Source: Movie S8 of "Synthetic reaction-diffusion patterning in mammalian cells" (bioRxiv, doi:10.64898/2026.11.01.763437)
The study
The authors build gene circuits in cultured human cells (AD-293 or U2OS derivatives; the available text does not say which is filmed). In Circuit 1, BMP4 signalling switches on a BRE promoter driving BMP4 and Activin; Activin signalling switches on an ARE promoter driving Smad6, which inhibits BMP signalling. They film confluent monolayers after washing out the BMP4 inhibitor Noggin, in medium with TMP (stabilises the reporters) and palbociclib (limits division).

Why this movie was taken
Random genomic integration makes each clone a different version of the circuit, so several are compared. Four Circuit 1 clones are shown, left to right: 9H, 12K, 15D, 22D. Red is nuclear mCherry (BRE activity); green is nuclear mCitrine (ARE activity). Within each clone, red and green share one fixed intensity range, so brightness should not be compared directly between clones. Images every 1.5 h, from 1.5 to 46.5 h. Scale bar 1 mm. The exact inhibitor doses are not stated for this movie; standard assay conditions are assumed.

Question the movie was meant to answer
How do the two reporters change over time and space in each clone, and do the clones behave alike?

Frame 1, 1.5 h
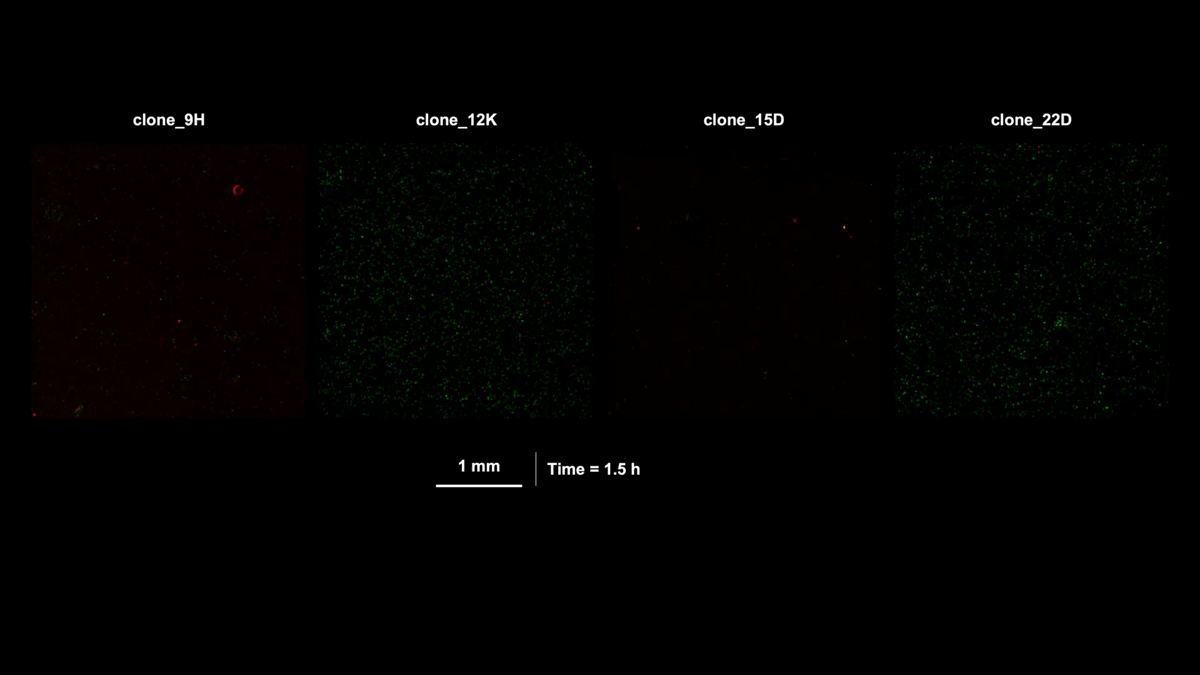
Each cell in these monolayers can both send and receive two diffusible signals. BMP4 acts through receptors and Smad1/5/8 to switch on BRE, which drives more BMP4 (self-amplification) plus Activin. Activin acts through Smad2/3 to switch on ARE, which makes Smad6, an intracellular brake on BMP signalling. Because both ligands leave the cell, neighbours share activation and inhibition. Noggin has held the loop down by sequestering BMP4, and its washout now tests whether BMP signalling ignites, spreads and then shuts itself off. Palbociclib limits division, so later changes should mostly reflect signalling rather than growth. The clones carry different integrations, probably altering promoter leak, ligand output and brake strength.

At 1.5 h the circuit is essentially at rest: no clone shows a field of mCherry-positive nuclei, as expected before BMP4 accumulates and reporter is made. Clones 12K and 22D do have faint mCitrine in many scattered nuclei, visible mainly after brightening. This suggests basal ARE activity, perhaps promoter leak or Activin signalling that Noggin does not block. Clone 15D has only isolated specks, possibly debris or dead cells. Clone 9H's mCherry-channel haze is not nuclear, so it is more likely background than BRE activity.

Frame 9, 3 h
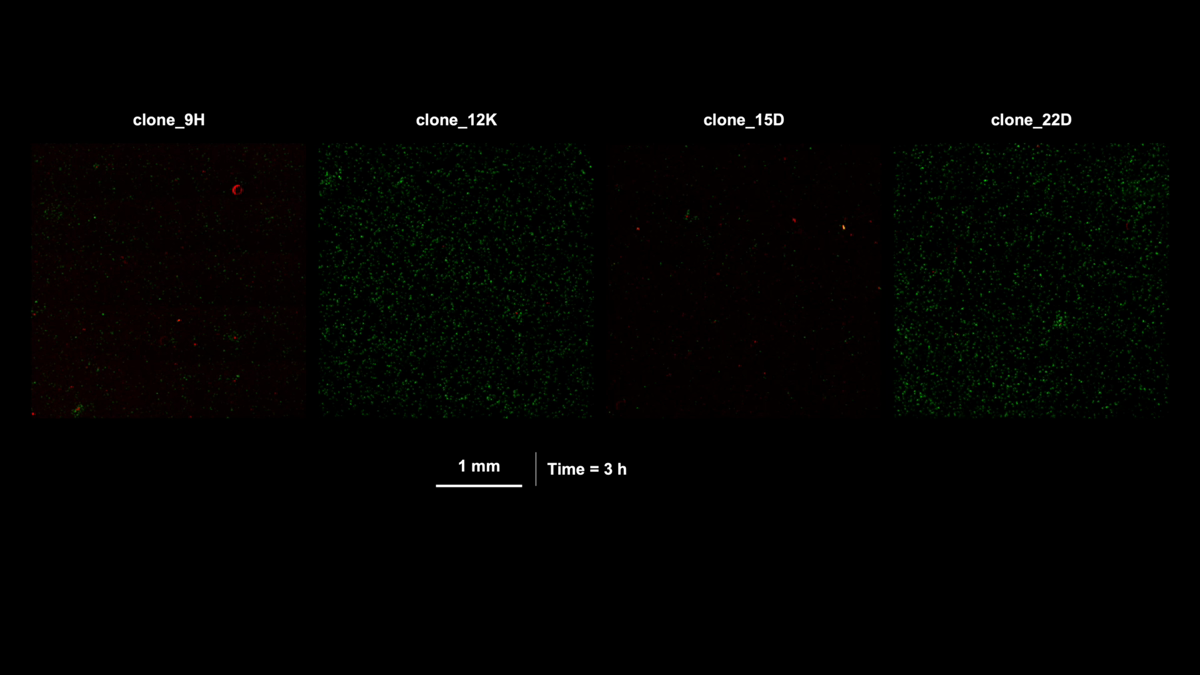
The cells are building up ARE reporter before any clear BMP ignition. From 1.5 to 3 h, mCitrine rises modestly in many nuclei of 12K and 22D. In 9H, sparse positive nuclei and a few small clusters, faintly present earlier, become more distinct. No clone shows a matching rise of nuclear mCherry across its monolayer. The weaker mCherry-channel haze in 9H is background and does not mean BMP signalling fell.

This order argues against the full relay, in which BMP4 drives BRE, BRE makes Activin and Activin drives ARE, as the source of the early mCitrine. More likely, TMP is protecting reporter made from a leaky ARE promoter or by basal Activin signalling, so the protein accumulates without new induction. If that basal activity also makes Smad6, some cells may begin with a partial brake on BMP.

Clone 15D remains nearly silent, with only a few more faint spots in either channel, consistent with lower basal ARE activity, though intensities are not comparable between clones.

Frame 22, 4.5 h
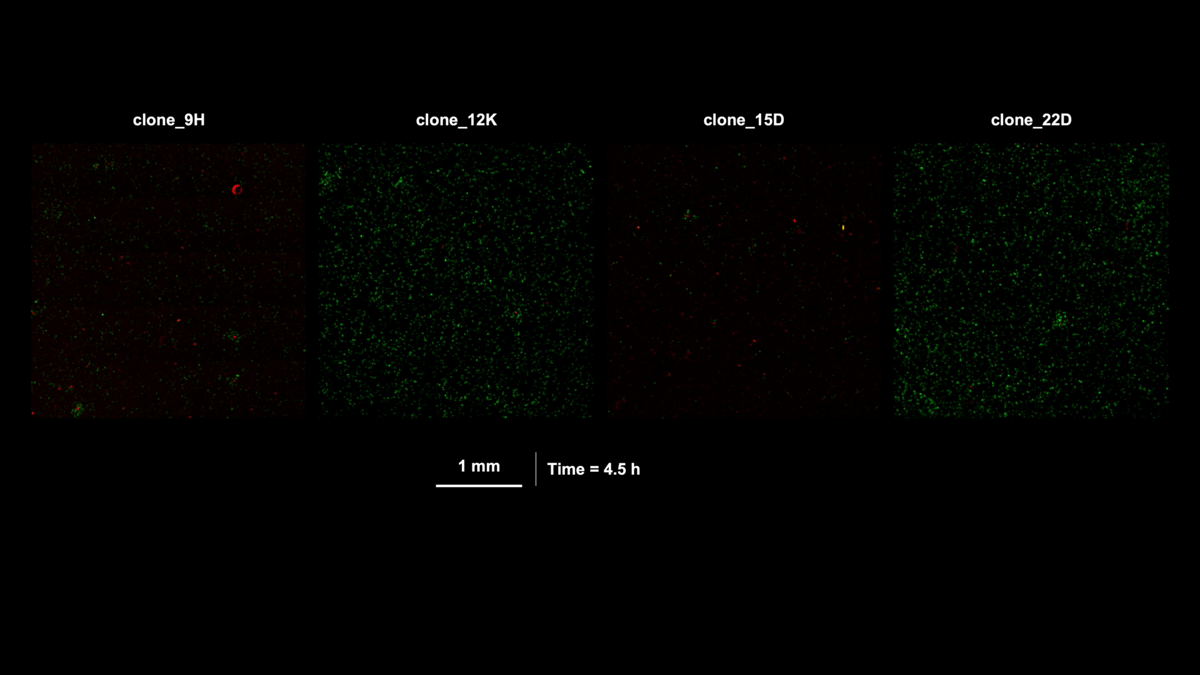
Clone 15D is starting to switch on its reporters in scattered single cells, which may be the first sign of BMP signalling after Noggin removal. Between 3 and 4.5 h, faint mCherry spots brighten in place and the number of clear ones more than doubles, too dispersed for a spreading front. Some of the specks I called possible debris are therefore probably living cells accumulating reporter. Cells with stronger promoter leak or BMP responsiveness might cross detection first, although TMP-stabilised basal mCherry would look similar.

Separate 15D cells gain weak mCitrine, and most spots carry mainly one reporter. Smad6 acts inside the cell that makes it, so ARE-active cells could be restraining their own BRE, but random differences in expression would explain this equally well.

In 22D, mCitrine rises by about a fifth across the monolayer, while in 12K it has already almost stopped rising. Neither has widespread mCherry, which still favours basal ARE activity over the BMP-to-Activin relay. In 9H, faint mCitrine increases overall, and a few of its small clusters already hold an mCherry-positive nucleus, so local BRE-active sources are possible there. No clone has ignited collectively.

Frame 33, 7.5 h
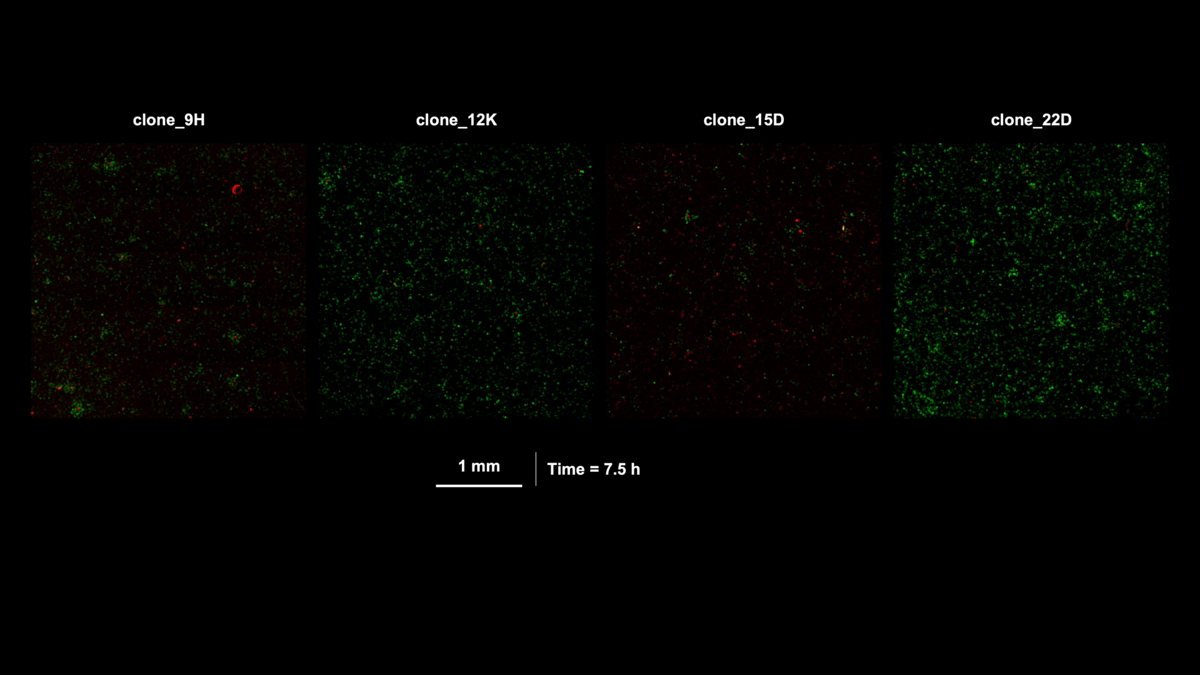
Clone 15D is moving furthest toward BMP activation, but cell by cell rather than as a wave. Between 4.5 and 7.5 h, earlier mCherry-positive nuclei brighten and the number of clear ones roughly triples across the monolayer at once, with no expanding front. That would fit BMP4 accumulating in the shared medium, with the most responsive cells crossing detection first. TMP-stabilised leak remains possible, because the rise is still gradual. More 15D cells also gain mCitrine, mostly in nuclei separate from the mCherry-positive ones.

Clone 9H now accumulates ARE reporter more clearly, in scattered nuclei and especially in several patches. Neighbours in a patch may share Activin, descend from one high-expressing cell, or simply be packed more densely.

In 12K, mCitrine has levelled off, as expected if basal reporter synthesis is approaching balance with loss. Clone 22D behaves differently: its mCitrine rises by about 40%, in scattered nuclei across the monolayer as well as in clusters, so its ARE promoter is still making reporter faster than it is lost. Both have only rare mCherry-positive cells, so this widespread ARE activity does not follow widespread BRE activation.

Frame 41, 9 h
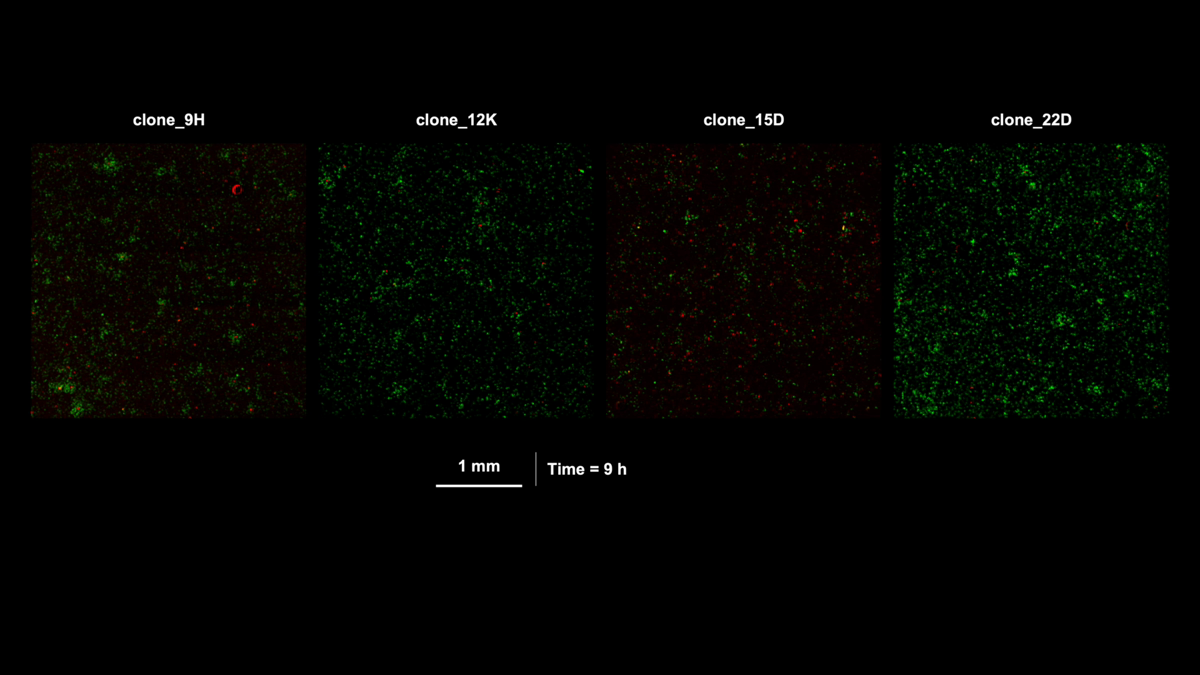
Clone 15D is now engaging both arms of its circuit. Between 7.5 and 9 h, many mCherry-positive nuclei brighten in place and new ones appear among them, while mCitrine also spreads to many more scattered nuclei. ARE activity rising soon after BRE activity is the order expected if BMP-responsive cells have begun releasing Activin. Because Activin is secreted, the responding cells need not be the ones making it, which offers another explanation, besides Smad6 restraint, for why most nuclei still show mainly one reporter. TMP-stabilised leak could also raise both reporters. The mCherry increase shows no sign yet of the Smad6 brake, and there is still no travelling front.

In 9H, mCitrine rises by about half, in scattered nuclei as well as patches. In 22D it rises by about a fifth and is strongest in local clusters. The patches fit shared Activin, common ancestry or dense packing. Clone 12K changes little overall: a few clusters become clearer and mCherry-positive nuclei remain rare. The clones are therefore diverging, with 15D showing the broadest mixture of BRE-positive and ARE-positive cells.

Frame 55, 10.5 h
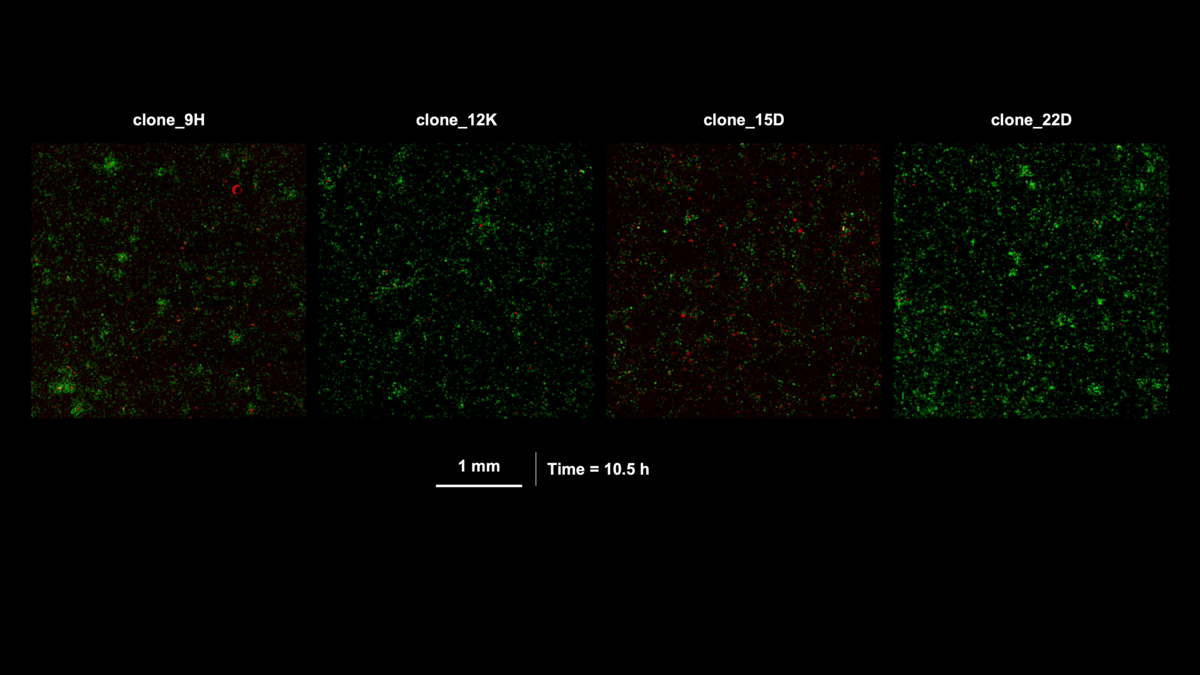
Clone 15D is now strengthening its ARE arm faster than its BRE arm. Between 9 and 10.5 h, mCitrine brightens in many nuclei and appears in others across the monolayer, for a gain of about 70%, often in small groups interspersed with mCherry-positive cells. Established mCherry-positive nuclei brighten only modestly, but new ones keep appearing, raising the number of clear ones by about 30%. This sequence fits Activin from BMP-responsive cells building up and activating Smad2/3 in neighbours, although slow accumulation of basal mCitrine could contribute.

If ARE also drives Smad6 in these cells, their brake should now be strengthening. The small gain in established nuclei could be its first effect, but one interval cannot show that, and recruitment of new BRE-positive cells continues. Because TMP stabilises mCherry, reduced BRE activity would probably appear first as a plateau, with any fall coming later.

Clone 9H gains about a third in mCitrine, and 12K and 22D about 15% each. Widespread mCherry is still absent, but several patches in each clone already have an mCherry-positive nucleus inside or beside them, so local BRE-active sources could be feeding them.

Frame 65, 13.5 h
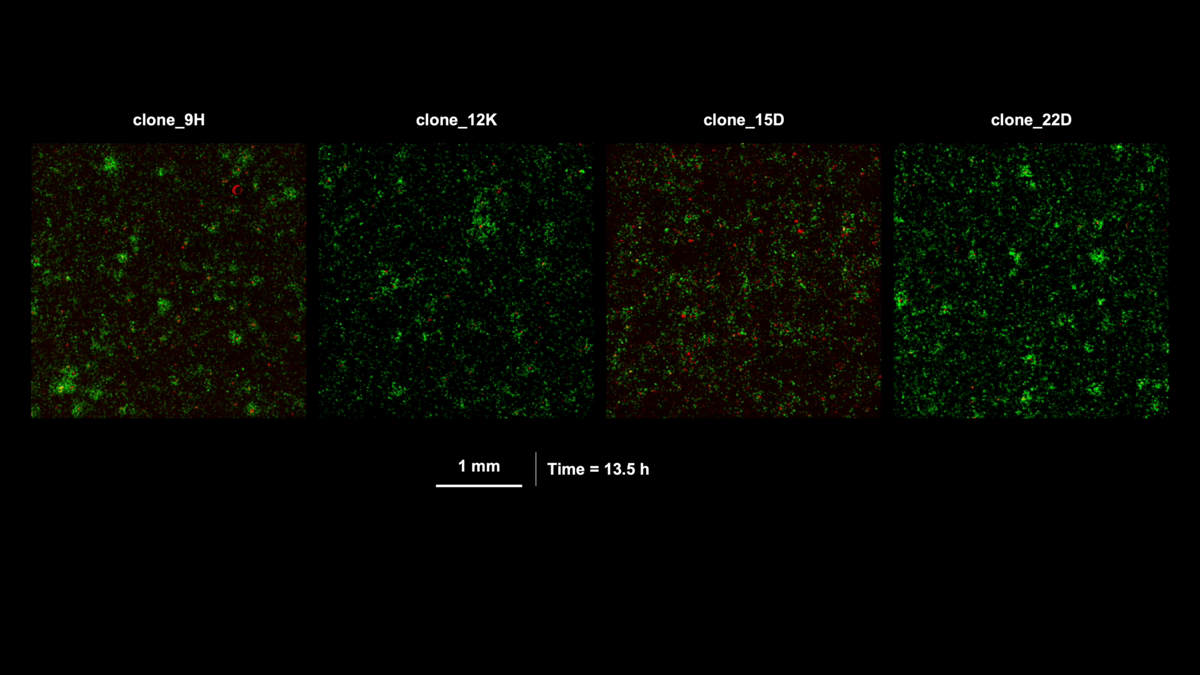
Clone 15D is still building its ARE response across the monolayer, and the responding cells are becoming more locally grouped. Between 10.5 and 13.5 h, mCitrine roughly doubles and small groups begin to join into irregular patches. The first mCherry-positive nuclei gain little, but newly detectable ones raise the number by about a fifth. BRE output in established cells may therefore be slowing as Activin and Smad6 build up while other cells still switch on; stable mCherry could hide a drop in promoter activity, and saturation would look similar.

In 9H, mCitrine rises in existing patches and new ones become distinct, all staying in place rather than spreading as fronts. Several contain one or a few mCherry-positive nuclei among mCitrine-positive neighbours. Those cells may be local Activin sources, but other patches have no obvious mCherry cell yet and many mCherry cells have no patch, so ancestry or packing remains possible.

Clones 12K and 22D strengthen most in a few clusters, but scattered nuclei between them also brighten by about a fifth. Their mCherry-positive cells are still few, yet many of them lie inside or beside these clusters.

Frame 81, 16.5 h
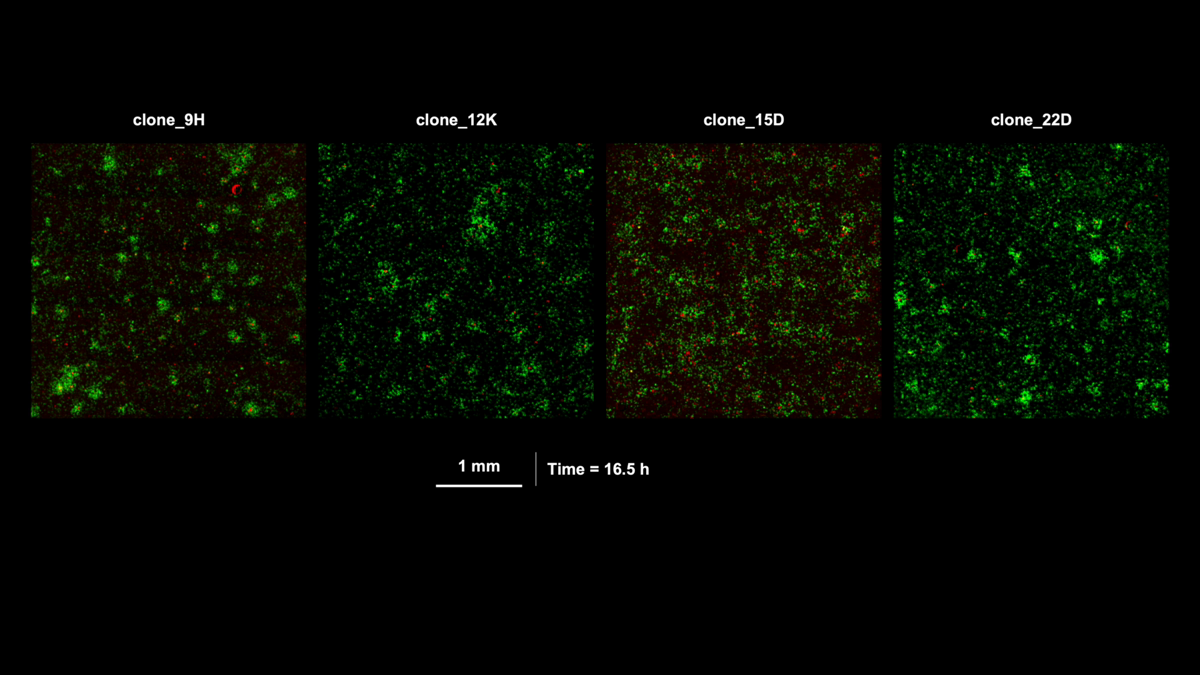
Clones 12K and 22D are building ARE activity most strongly around local centres, while 15D keeps responding across its whole monolayer. In 12K, existing mCitrine clusters become denser, and several, including the largest, contain a few mCherry-positive nuclei, whose number rises by about a third. In 22D several clusters brighten severalfold. Scattered nuclei between clusters do not fade in either clone; they still gain slightly. This fits a few BRE-active cells releasing Activin that acts mainly on near neighbours, on top of basal reporter elsewhere. Not every cluster has a visible mCherry cell, so inherited differences in expression remain possible. In 9H the patches also strengthen, and here the scattered nuclei between them do begin to dim, so the patches stand out better.

In 15D, mCitrine gains about half and the groups merge further. Most established mCherry-positive nuclei hold steady while new ones raise the number by about 15%. That fits Smad6 limiting further BRE output in cells already on, without stopping new cells from switching on. Some of 15D's row-and-column patchiness may be image tiling, so I would not read all of it as signalling range.

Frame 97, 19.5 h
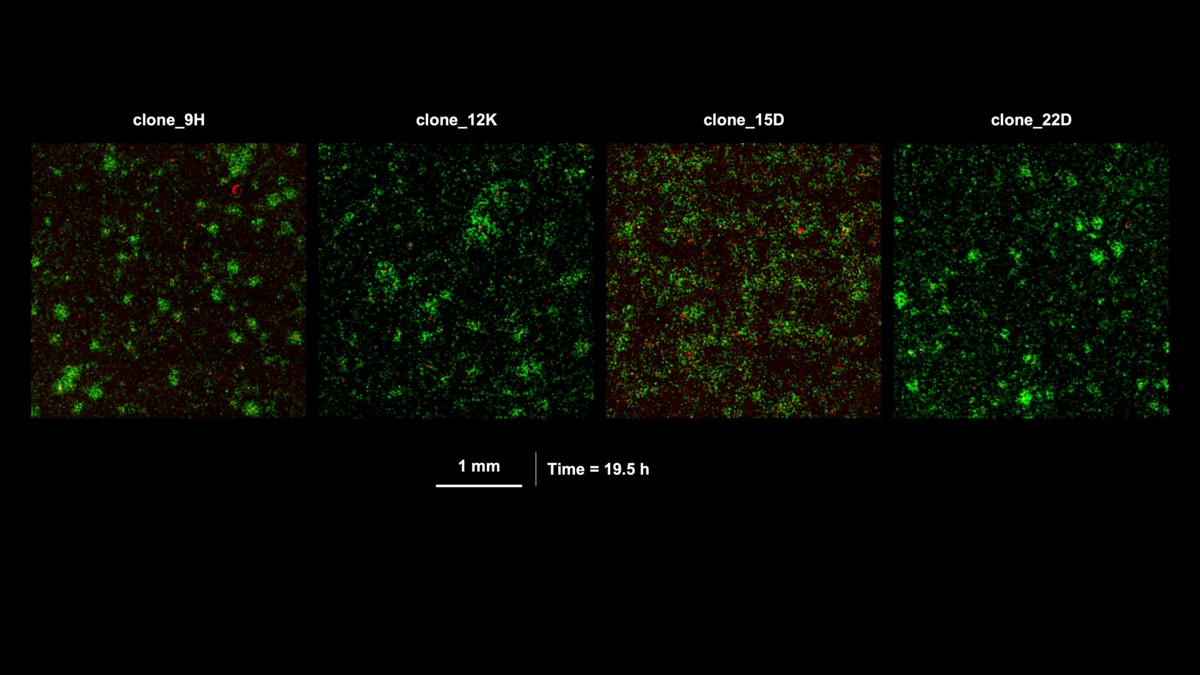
Clone 15D is still adding ARE output while its BRE arm grows more slowly. Between 16.5 and 19.5 h, mCitrine gains almost a third, mostly within groups already present, which fill in rather than advance as fronts. The earliest mCherry-positive nuclei hold steady, later ones still brighten, and one small knot of neighbours strengthens clearly. That local gain suggests any Smad6 brake is uneven from cell to cell: those cells may make little Smad6 or receive more BMP4. A plateau in established nuclei with continued recruitment fits partial restraint by Smad6, but saturation or stable mCherry masking a promoter shutdown remains possible.

Clone 12K is now switching on more BRE: its clear mCherry-positive nuclei rise by about half, many within or beside ARE clusters, while mCitrine gains modestly. In 22D, scattered nuclei between clusters stop gaining while the strongest clusters rise by about half and at least one other starts to fade, so basal ARE may be near balance with loss and only some local sources are strengthening. In 9H, existing patches grow brighter and new ones become distinct without moving, so its response remains local.

